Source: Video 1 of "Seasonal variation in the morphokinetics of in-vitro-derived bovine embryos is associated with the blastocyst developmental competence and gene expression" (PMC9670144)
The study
The authors collect cow oocytes from slaughterhouse ovaries in the cold and hot seasons, mature and fertilise them in vitro, and film the resulting embryos in an incubator with a built-in camera. They compare the timing, pattern and morphology of early divisions, development to blastocyst, and blastocyst gene expression.

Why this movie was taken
It is a representative example for the classification of cleavage patterns. One putative zygote, cultured individually in a time-lapse dish in KSOM medium at 38.5°C, is filmed in transmitted red light (635 nm, ×20 objective, NA 0.35). There is no fluorescent marker; grey levels show only optical contrast. The system records every 5 min through seven focal planes; the frame interval in this file is not stated. The printed clock runs from 19.8 h to 98.1 h; the paper counts time from fertilisation, but the clock's zero is not stated. Single panel, no scale bar. The season of this embryo is not stated.

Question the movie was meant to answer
When and how does this embryo divide, and how do its cells compare with one another in number, size and timing?

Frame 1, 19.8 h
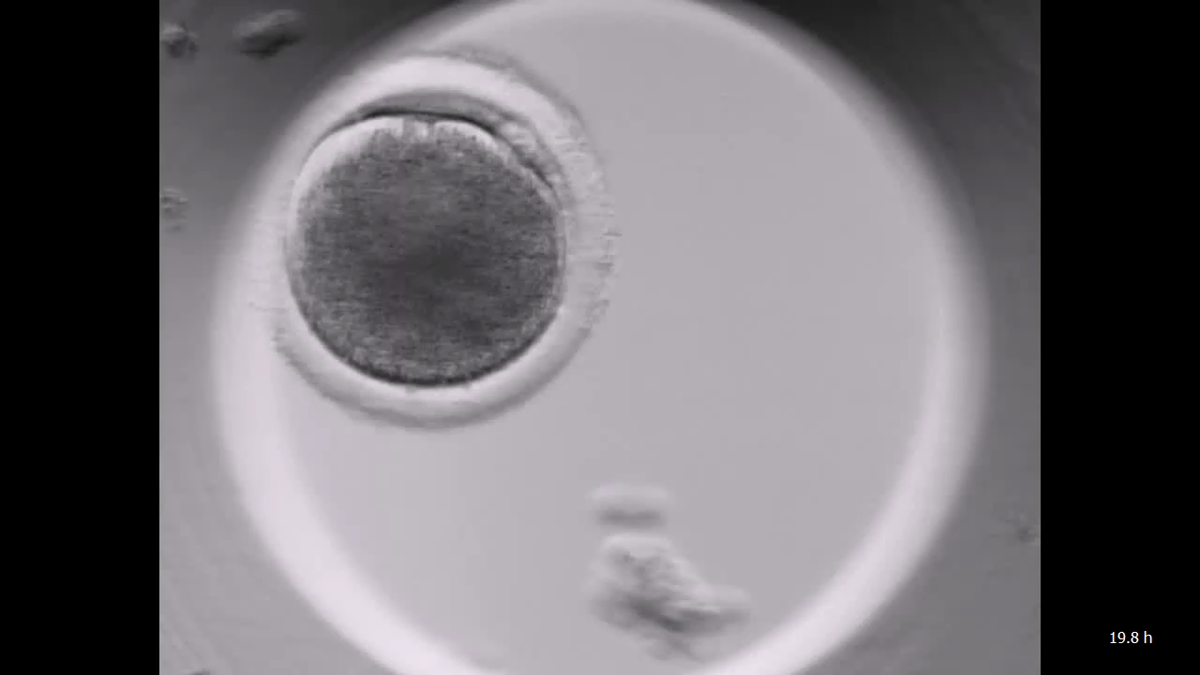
The putative bovine zygote is still one undivided cell, held inside its zona pellucida, the glycoprotein coat that will keep the daughter cells together. Its cytoplasm is dark because bovine eggs are packed with lipid droplets, which scatter transmitted light and would hide pronuclei, so this frame cannot confirm fertilisation. The dark organelles fill most of the cell but leave a clear cortical rim on one side. There the cell has drawn back from the zona, opening a crescent of perivitelline space; the flattened material within it may include a polar body, though I can't identify one securely.

If the clock runs from fertilisation, a normal zygote at 19.8 h would have formed its two pronuclei and be replicating DNA ahead of the first mitosis, which in other bovine IVF work usually comes at about 24 to 32 h. The smooth, round outline, with no furrow, fits interphase, but an unfertilised egg could look the same. The early cleavages divide the egg's volume without growth, running on maternal mRNA and protein until the major activation of the embryo's genome around the 8- to 16-cell stage. The movie will therefore test whether spindle and furrow share that cytoplasm evenly, into how many cells, and how synchronously those cells divide again.

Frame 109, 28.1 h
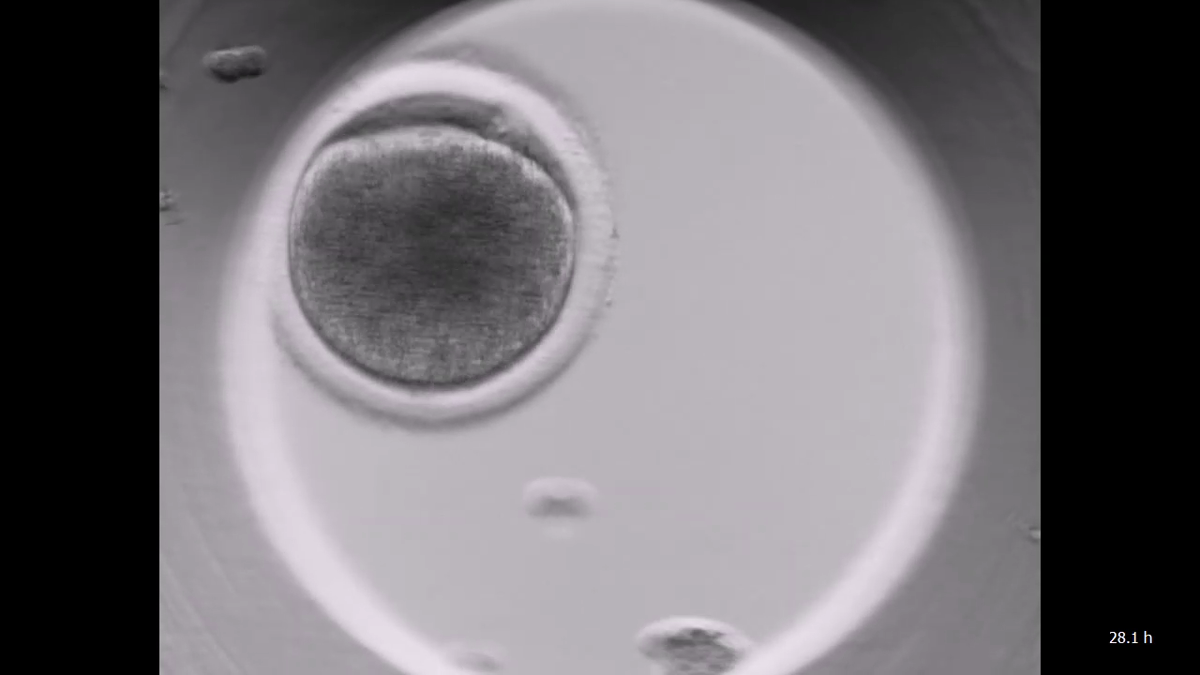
The cell now seems to be leaving its long interphase for the first mitosis, though it has not yet divided. Until 28.0 h it stayed round. Over the first three hours the dark organelles and lipid spread into the clear cortical rim, probably carried by microtubules and cortical actin. A paler, organelle-poor zone persisted beneath the perivitelline crescent, clearest at about 26-27 h. It could mark a pronuclear region, but no nuclear membrane or nucleolus is resolved.

From about 27 h that zone faded, and by 28.0 h it had almost gone while the cell was still round. This order would fit breakdown of the pronuclear envelopes about an hour before cell division. Then, within about 0.15 h, the dark cytoplasm shifted toward the crescent and the cell flattened on that side and widened across, enlarging the perivitelline space. Anaphase elongation, with actomyosin beginning to tighten the cortex where a furrow may form, would do this. Cortical contraction without division would look similar, so a furrow is the needed test. The timing suits a bovine first cleavage, making an inert, unfertilised egg less likely.

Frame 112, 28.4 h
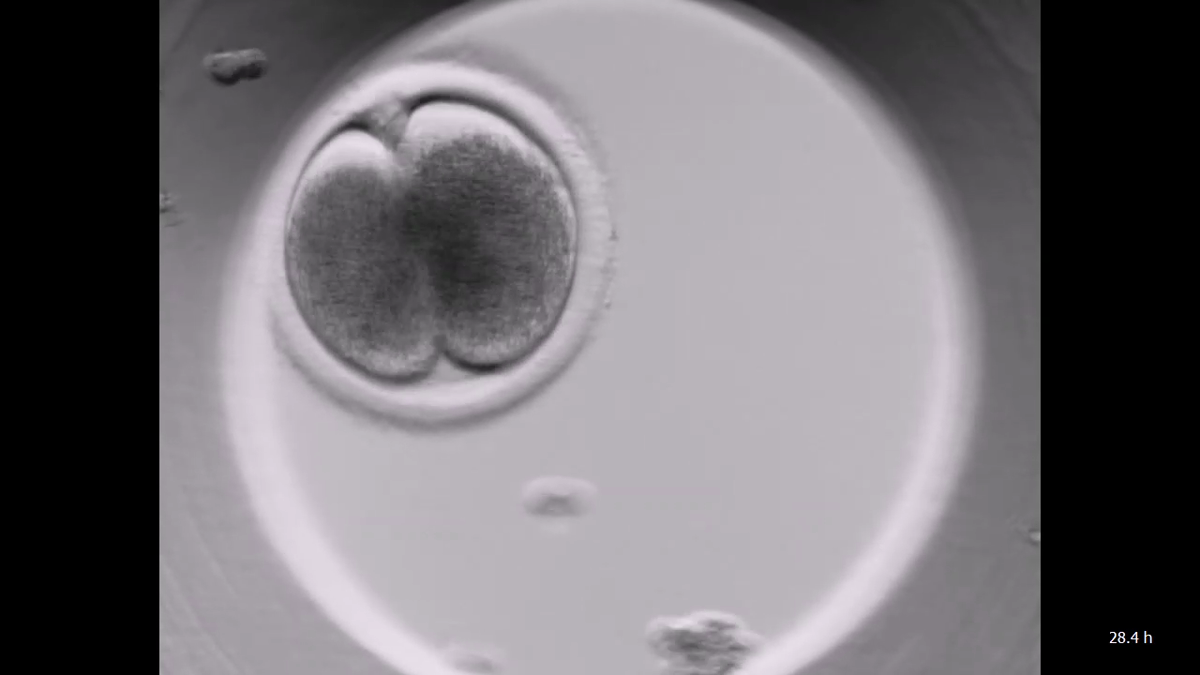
The zygote is now in its first cleavage. A furrow cuts in from opposite sides within roughly 0.3 h, which confirms that the flattening at 28.1 h was the prelude to cytokinesis. At 28.3 h the furrow is deeper on the crescent side and only a shallow dent opposite. By 28.4 h both ends are sharp clefts. The anaphase spindle probably placed a RhoA-driven actomyosin ring here, but whether the cells have fully separated is hidden by dark, perhaps overlapping cytoplasm.

Both daughters push clear, organelle-poor caps into the former crescent, squeezing its material, possibly including a polar body, into the cleft. Cortical tension may be driving fluid cytoplasm outward there while lipid and organelles lag behind.

There are two lobes, so this is not a direct split into three or more so far. The partition looks uneven, with one daughter broader, though tilt could exaggerate this. Cleavage argues against an inert egg, but parthenogenetic activation remains possible.

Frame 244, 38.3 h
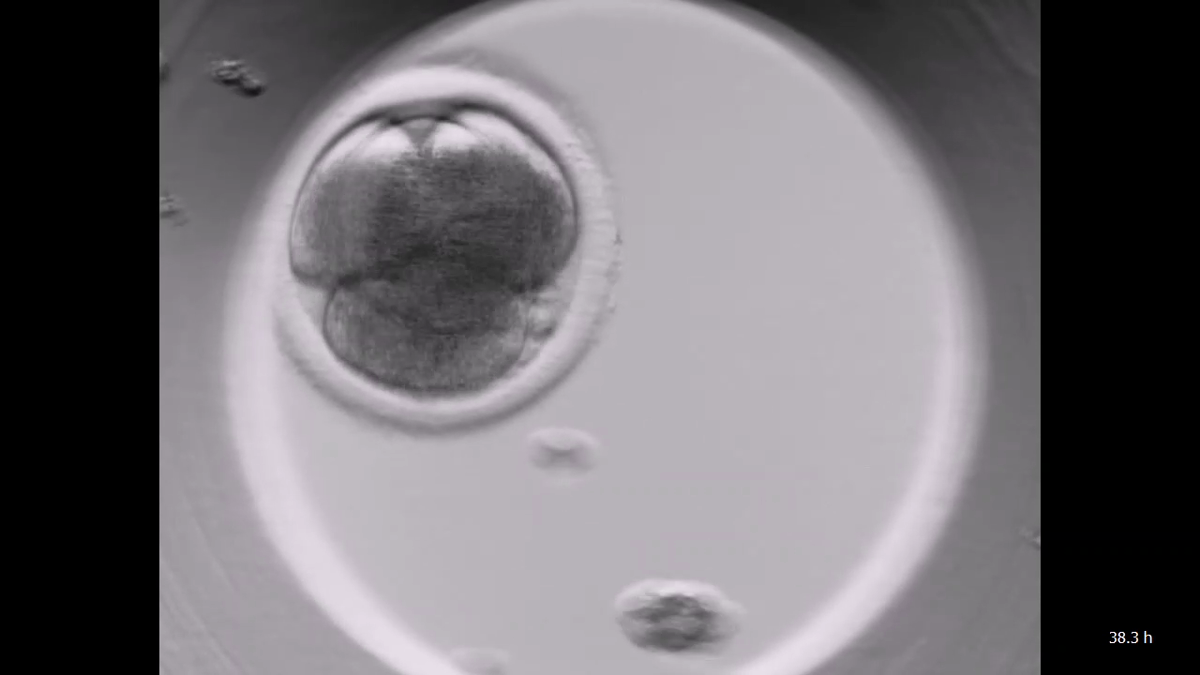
The embryo has gone from two cells to four, dividing one daughter shortly after the other. It paused as two cells for nearly nine hours, close to the 9.1 ± 1.3 h second cycle of other bovine IVF embryos (PMC3348877). During the pause the daughters slid and overlapped, and one cell's curved membrane crossed the other's clear cap, supporting two separate blastomeres. The uneven partition I suggested earlier is now less certain, since tilt and overlap changed their apparent sizes. Organelles in one daughter spread back into much of its cap, while the other cap stayed clear. Interphase DNA replication probably occupied much of this time.

At 37.2 h the daughter that looked smaller indented at its flank, and by 37.4 h a furrow crossed it while its sister kept an unbroken outline. The sister was cleft on the opposite flank at 38.0-38.3 h. The embryo therefore spent less than an hour with three cells, so this round is nearly synchronous, although part of the fourth cell lies under its neighbours. Each furrow separates a capped cell from a darker partner, so the clear cytoplasm goes mainly to one daughter of each pair, an unequal inheritance of contents. Small rounded bodies beside the second cleft may be fragments or a polar body.

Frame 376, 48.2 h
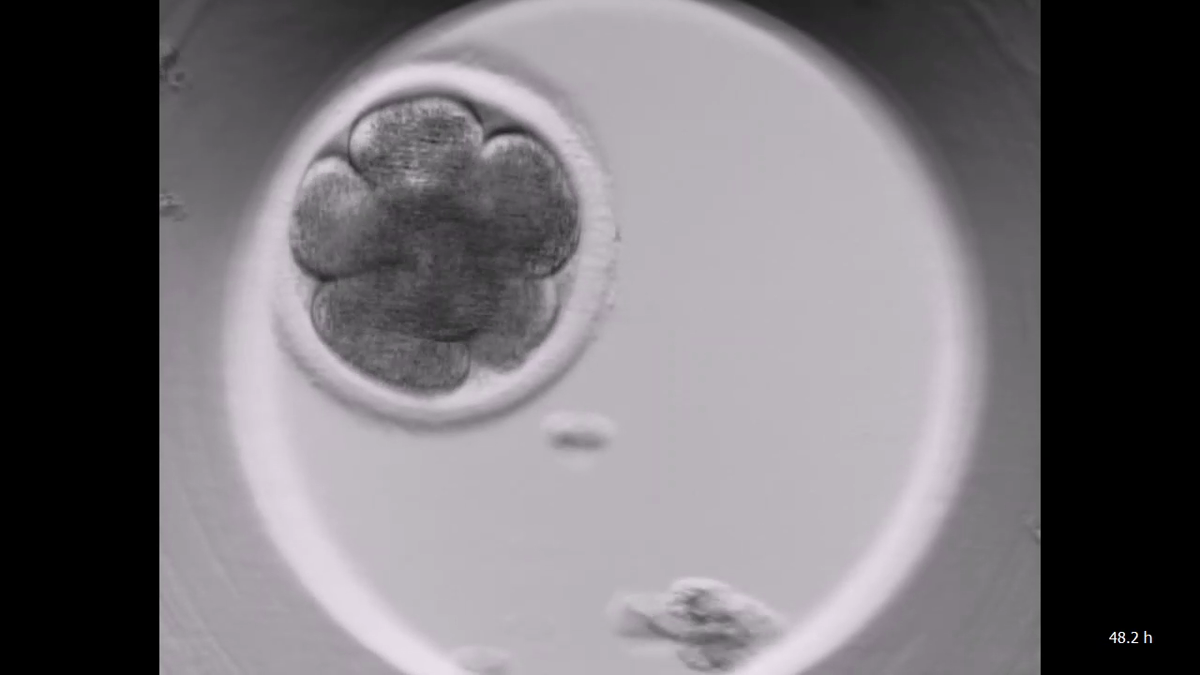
The embryo held its four-cell arrangement until about 45 h, then went through a third round of divisions staggered over roughly two hours. During the pause the two capped lobes and the opposite mass barely moved, which fits an interphase with DNA replication. Pale patches in the lobes by 43-45 h may be nuclei, but they could also be cell overlap.

From 45.3 h a granular cell rose between the capped lobes, and at 45.8-45.9 h a cleft cut it off from the lobe on one side. The lower mass was remodelled next, losing part of its outline and gaining a notch at 46.2-46.5 h. The cleft on the other side of the granular cell opened last, at 47.3-47.6 h. Sliding of previously hidden cells could contribute to some of these boundaries. The interval from the second round is about 8-10 hours, near the 8.1 ± 1.3 h third cycle of other bovine embryos (PMC3348877). By 48.2 h at least five rounded blastomeres show at the margin. Eight cells are possible, as some would be buried, so neither exact number nor size equality can be settled.

The clear caps largely went between 45.3 and 48 h, first on the side that was cleft first, as organelles spread through these cells, probably by mitotic cytoskeletal remodelling. In other bovine work, major genome activation begins around this stage.

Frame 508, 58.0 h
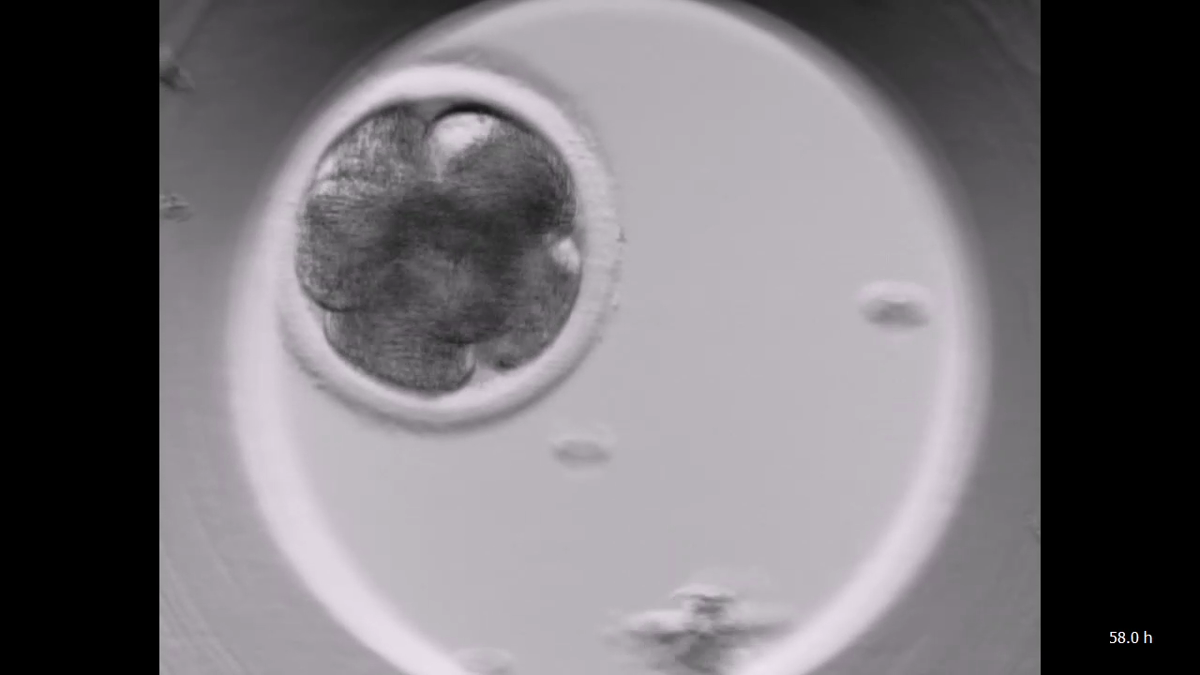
The embryo has paused its visible cleavages for nearly ten hours, but its cells have reorganised inside. No new furrow is clear, although hidden divisions can't be excluded. In other bovine work the fourth cell cycle is long, coinciding with major genome activation; a pause here fits that but does not show transcription, and developmental arrest could look similar so far.

From about 51 h, the blastomere beside the uppermost cell cleared its outer cytoplasm, and the cap kept enlarging as dark organelles and lipid withdrew inward, probably through cytoskeletal transport. Smaller clear areas appeared later near other cells, though some may be fluid-filled gaps. Since caps faded around the third division and now return, clearing may be reversible and linked to the cell cycle.

The deep clefts became shallower, most noticeably after 56 h, as neighbouring cells flattened together. Stronger cadherin adhesion could contribute, but sliding or preparation for division could too, so I wouldn't call this compaction.

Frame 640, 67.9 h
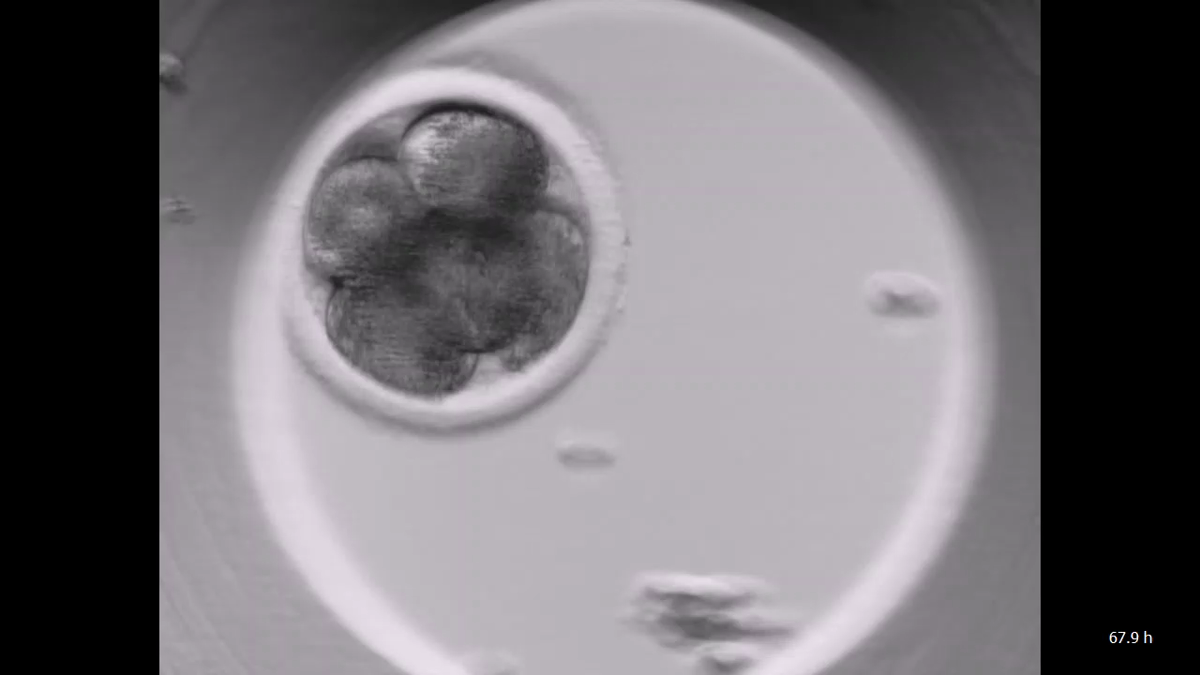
The embryo still shows no clear new cleavage, about 20 hours after its third round of divisions, but its blastomeres have rearranged and rounded up. This reverses the flattening seen at 58 h, so that change was not the start of stable compaction. The large capped cell now stands uppermost. Beside it, between 59 and 64 h, the former top cell and its left-hand neighbour slid over one another, leaving one round cell with only a narrow crescent of the other showing behind it. The visible count therefore falls without any cell being lost. The upper-left surface drew back from the zona, and the clefts around the capped cell deepened. Weaker adhesion or higher cortical tension could drive this; mitotic rounding normally passes much faster.

The round cell keeps a pale centre from about 61 h onward, possibly an interphase nucleus, although no membrane is resolved. Both remaining clear caps shrank from about 64 h as organelles spread back: the small right-hand one was gone by 66 h, and the uppermost cell's had halved by 67.9 h. Because they refilled without visible division, their link to mitosis is weaker than I suggested. A 20-hour pause does not favour arrest, because bovine embryos that reach blastocyst can spend 41.5 ± 5.9 h in the fourth cycle (PMC3348877).

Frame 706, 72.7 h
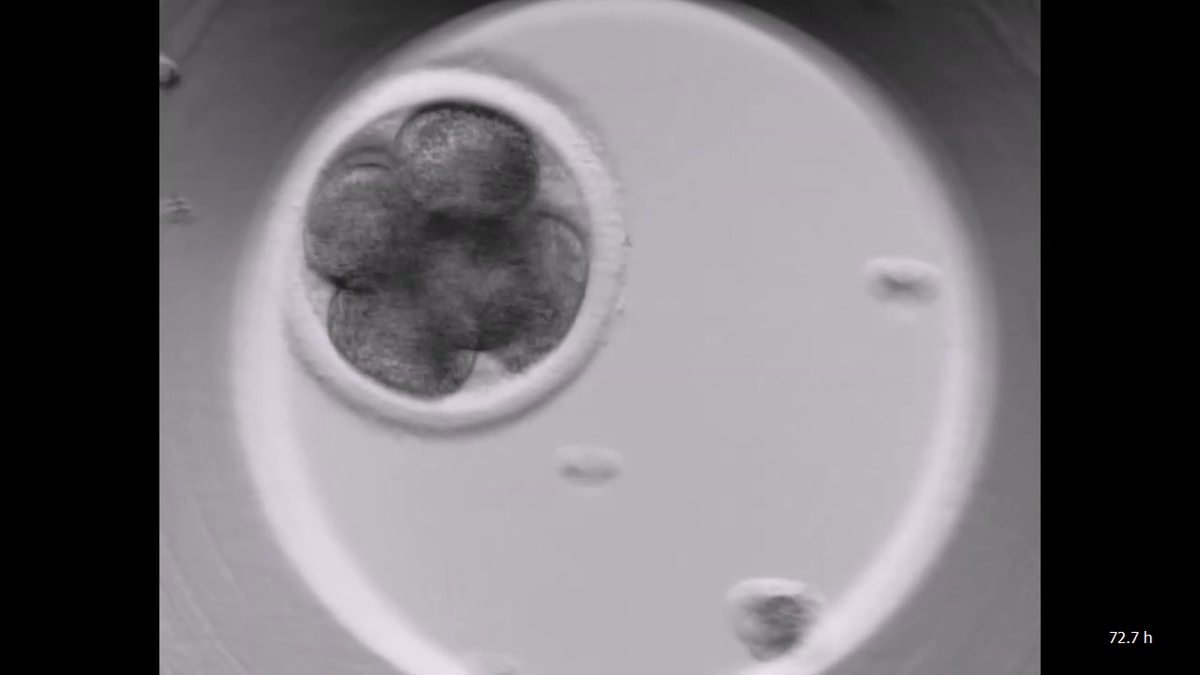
The embryo spends these nearly five hours without a visible cleavage, its blastomeres staying rounded and separated by deep clefts, with neither compaction nor breakdown. The visible cell count doesn't rise, though buried cells could hide a division.

The changes are internal and slow. The uppermost blastomere's remaining clear cap darkens until it has almost gone, as organelles and lipid spread through it, and the cell settles slightly away from its right-hand neighbour. The round cell beside it loses its pale centre at about 69-70 h, while a narrow crescent, probably the edge of the cell hidden behind it, still shows beyond its outer margin. Nuclear envelope breakdown could erase a nucleus, but no furrow has followed, so rotation, organelle movement or a change of focus is likelier. My reading of that centre as a nucleus is therefore weaker.

This redistribution suggests the cells remain active. The pause is now about 25 hours, still shorter than the 41.5 ± 5.9 h fourth cycle of bovine embryos that reach blastocyst (PMC3348877), so its length alone doesn't separate a normal long cycle from arrest.

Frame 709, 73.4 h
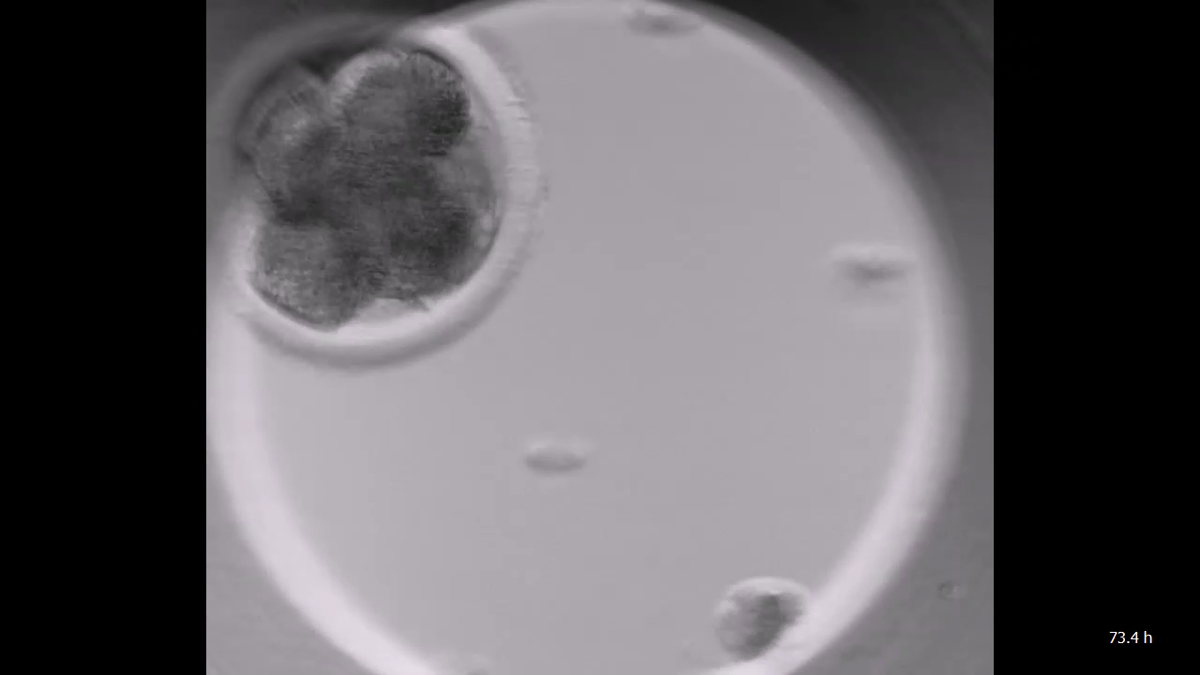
The embryo shows no convincing division in these 0.7 hours. It has instead been carried as one unit against the well wall, with the zona pellucida holding its blastomeres together. The embryo moved by 72.9 h, while the whole well and nearby debris also shifted, and the clock then jumps about half an hour. That points to the dish being handled, perhaps for a culture step, and not to embryo motility.

The uppermost cell, the round cell beside it and the lower mass keep their relative places, so adhesion and the zona withstood the disturbance. The cleft beside the lower mass looks broader and shallower, and the right-hand cell's edge shows small clear bodies. Tilt, a new focal plane and the wall's optical edge could explain both, so I wouldn't infer compaction, fragmentation or a new cell. The fourth cycle still appears paused, and nothing here helps separate a long interphase from arrest.

